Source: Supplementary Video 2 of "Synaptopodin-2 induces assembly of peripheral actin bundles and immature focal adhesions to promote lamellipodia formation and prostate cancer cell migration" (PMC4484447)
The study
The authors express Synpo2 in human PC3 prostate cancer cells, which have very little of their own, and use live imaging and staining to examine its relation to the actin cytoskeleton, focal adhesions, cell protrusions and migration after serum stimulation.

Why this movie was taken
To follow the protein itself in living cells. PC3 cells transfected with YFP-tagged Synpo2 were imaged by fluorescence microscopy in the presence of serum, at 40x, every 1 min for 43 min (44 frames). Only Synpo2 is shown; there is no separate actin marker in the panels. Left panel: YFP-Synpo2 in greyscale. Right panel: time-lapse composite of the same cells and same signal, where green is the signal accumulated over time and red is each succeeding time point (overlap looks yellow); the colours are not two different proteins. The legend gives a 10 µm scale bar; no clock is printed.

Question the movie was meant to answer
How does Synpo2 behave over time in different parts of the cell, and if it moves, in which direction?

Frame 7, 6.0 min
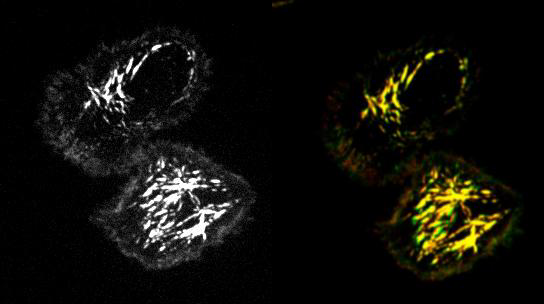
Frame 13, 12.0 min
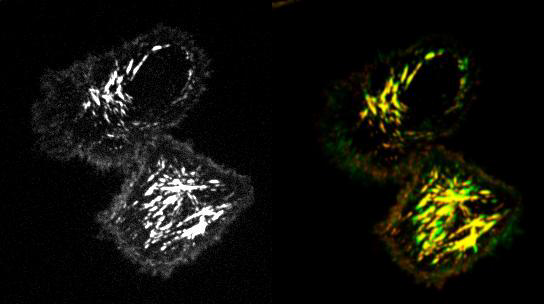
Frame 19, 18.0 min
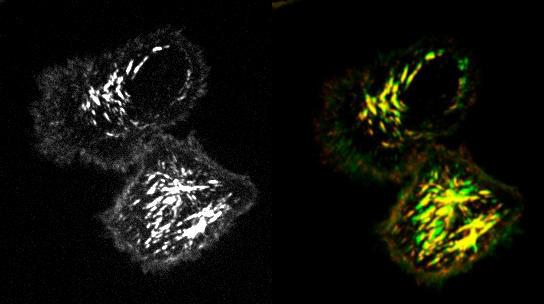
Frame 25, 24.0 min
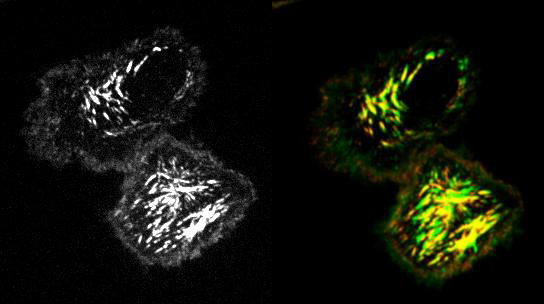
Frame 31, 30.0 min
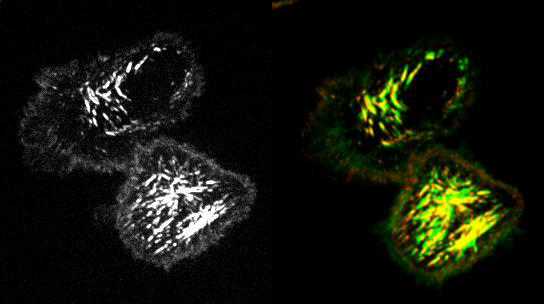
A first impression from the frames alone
Rods appear to slide partly along their own axes rather than sideways like arcs. Seen: many rods here slant toward the central node, and the composite leaves older positions at or near their outer ends as they creep inward. Known: transverse arcs move perpendicular to their length, whereas material on radial fibres moves along the fibre. Inference: these rods may be segments carried along longer, dimmer actin fibres, or segments that gain Synpo2 at the inner end and lose it at the outer end. Pure inward flow of arcs and axial treadmilling would give the same summary direction but imply different mechanisms.

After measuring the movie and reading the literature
Outer Synpo2 rods slide lengthwise in one cell
In one prostate cancer cell, most tracked Synpo2 rods on the old-protrusion side (22 of 26) crept inward along the shared direction of their array, fastest at the outer edge and stalling near the centre; whether they ride on an actin cable or turn over at their ends was not tested.

What cannot be tested comes first: there is no bleach mark, adhesion marker or drug in these movies, so whether rods are carried or renewed at their ends, and what drives them, is not decided.

What is seen is narrower than inward flow everywhere. In the lower cell's old-protrusion array, 22 of 26 tracked rods moved inward along the rod axis, and 19 of 26 moved more along it than across it, at 0.20 against 0.04 px/min. The result survives restriction to frames 4-37 (17 of 19, though at 0.13 px/min) and removal of slow drift (23 of 26). Synthetic rods show no axial bias. Because nearly all rods in the array share one tilt, shuffling their orientations changes nothing (p=0.26): the motion is along the array's axis, and a rod-by-rod link is not shown there.

The motion belongs to the outer half. Patch speeds fall from 0.37 px/min at the edge to zero inward. On axial lines, outer bright peaks moved inward in 10 of 12 and outer dark gaps in 7 of 8, at nearly equal speed (0.21 and 0.22 px/min); inner ones did not (13 of 29 and 11 of 27). Gaps travelling with rods favour carriage along a shared track over independent gain and loss at each rod's ends. In-line neighbours drew closer in 12 of 15 pairs, some sharing a rod. Against carriage, both ends advanced in only 13 of 26 rods, and outer ends beating inner ends is only a trend (17 of 26, p=0.07). Crowding where flow stalls is measured; active shortening is inference.

The second cell does not follow suit. Its left array moved mainly axially (11 of 15) but away from the nucleus (axial component toward it in 1 of 15), and its other rods moved more sideways (mainly axial in 3 of 8). In Video 3, one Synpo2 cell shows axial inward flow (79% of patches) and one negative cell none. Actin there moves with Synpo2, but bleed-through is not excluded.

The source paper already shows inward flow in this very array: three puncta on one slanted row in Fig. 3C. Fixed images show cell-body bundles lost in blebbistatin and adhesions at bundle ends. Radial fibres growing from adhesions, with arcs lying across them, are textbook. What remains new is an axial measurement in one array of one cell: a small, new case of a known kind. A stripe bleach with an adhesion marker would decide between carriage and turnover.

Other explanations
1. End turnover of each rod (gain inside, loss outside), about 20%. Against: gaps move with rods at the same speed in the outer zone; inner ends are not faster than outer ends (17/26 outer faster). For: 13/26 rods do not advance at both ends; exchange was never measured. Coordinated turnover of a whole train is not excluded.
2. Sideways arcs, about 3% for this array: transverse median 0.04 px/min. Upper-cell rods outside the left array do move more sideways (3/8 mainly axial), so the measure can report transverse motion.
3. Drift or whole-cell translation, about 4% for the lower array: opposite sides converge (lower-right 6/6 and lower-top 8/8 toward the node) and drift subtraction keeps 23/26. It may contribute to the upper-left array's leftward motion: toward-nucleus motion rises from 3/15 to 6/15 on subtraction.
4. Long-axis tracking bias, about 3%: no bias in synthetic rods.
5. Sliding adhesions marked by Synpo2, about 5%: no adhesion marker in the movie; in Fig. 5 paxillin lies at bundle ends, not along the rods.

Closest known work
Nearest: PMC4484447 (source, opened). Same cell, same array, inward kymograph. Left as new: only the axial/transverse split, the inward slowing, and gaps moving with rods, in one array.
PMC3718327 (opened): dorsal fibres elongate from leading-edge adhesions; arcs lie perpendicular and move to the nucleus. Same geometry; no Synpo2; dorsal fibres described as non-contractile.
PMC8610420 (opened): Drosophila stress fibres add segments in front and shorten behind. Differs: front-forming adhesions stay fixed to the substrate; here the Synpo2 segments move.
PMC6281606 (opened): smooth retrograde flow of transverse arcs and stress-fibre contraction in U2OS; other protein.
Abstract only: PMC4714978, PMC9432837, PMC10778272.
From memory, not checked: Endlich 2007; Guo & Wang 2007.

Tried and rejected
Claim that each rod follows its own axis: not supported within the array (shuffle p=0.26). Claim of inward sliding in the movie generally: rejected, the upper-left array goes the other way (1/15). Uniform compaction at about 1%/min: downgraded; rod shortening is a trend (p=0.07), gap pairs overlap, and the inner half has no inward flow. Actin co-motion in Video 3: downgraded for possible bleed-through. Composite red channel: blurrier, not used. A check returned nothing and was rerun.

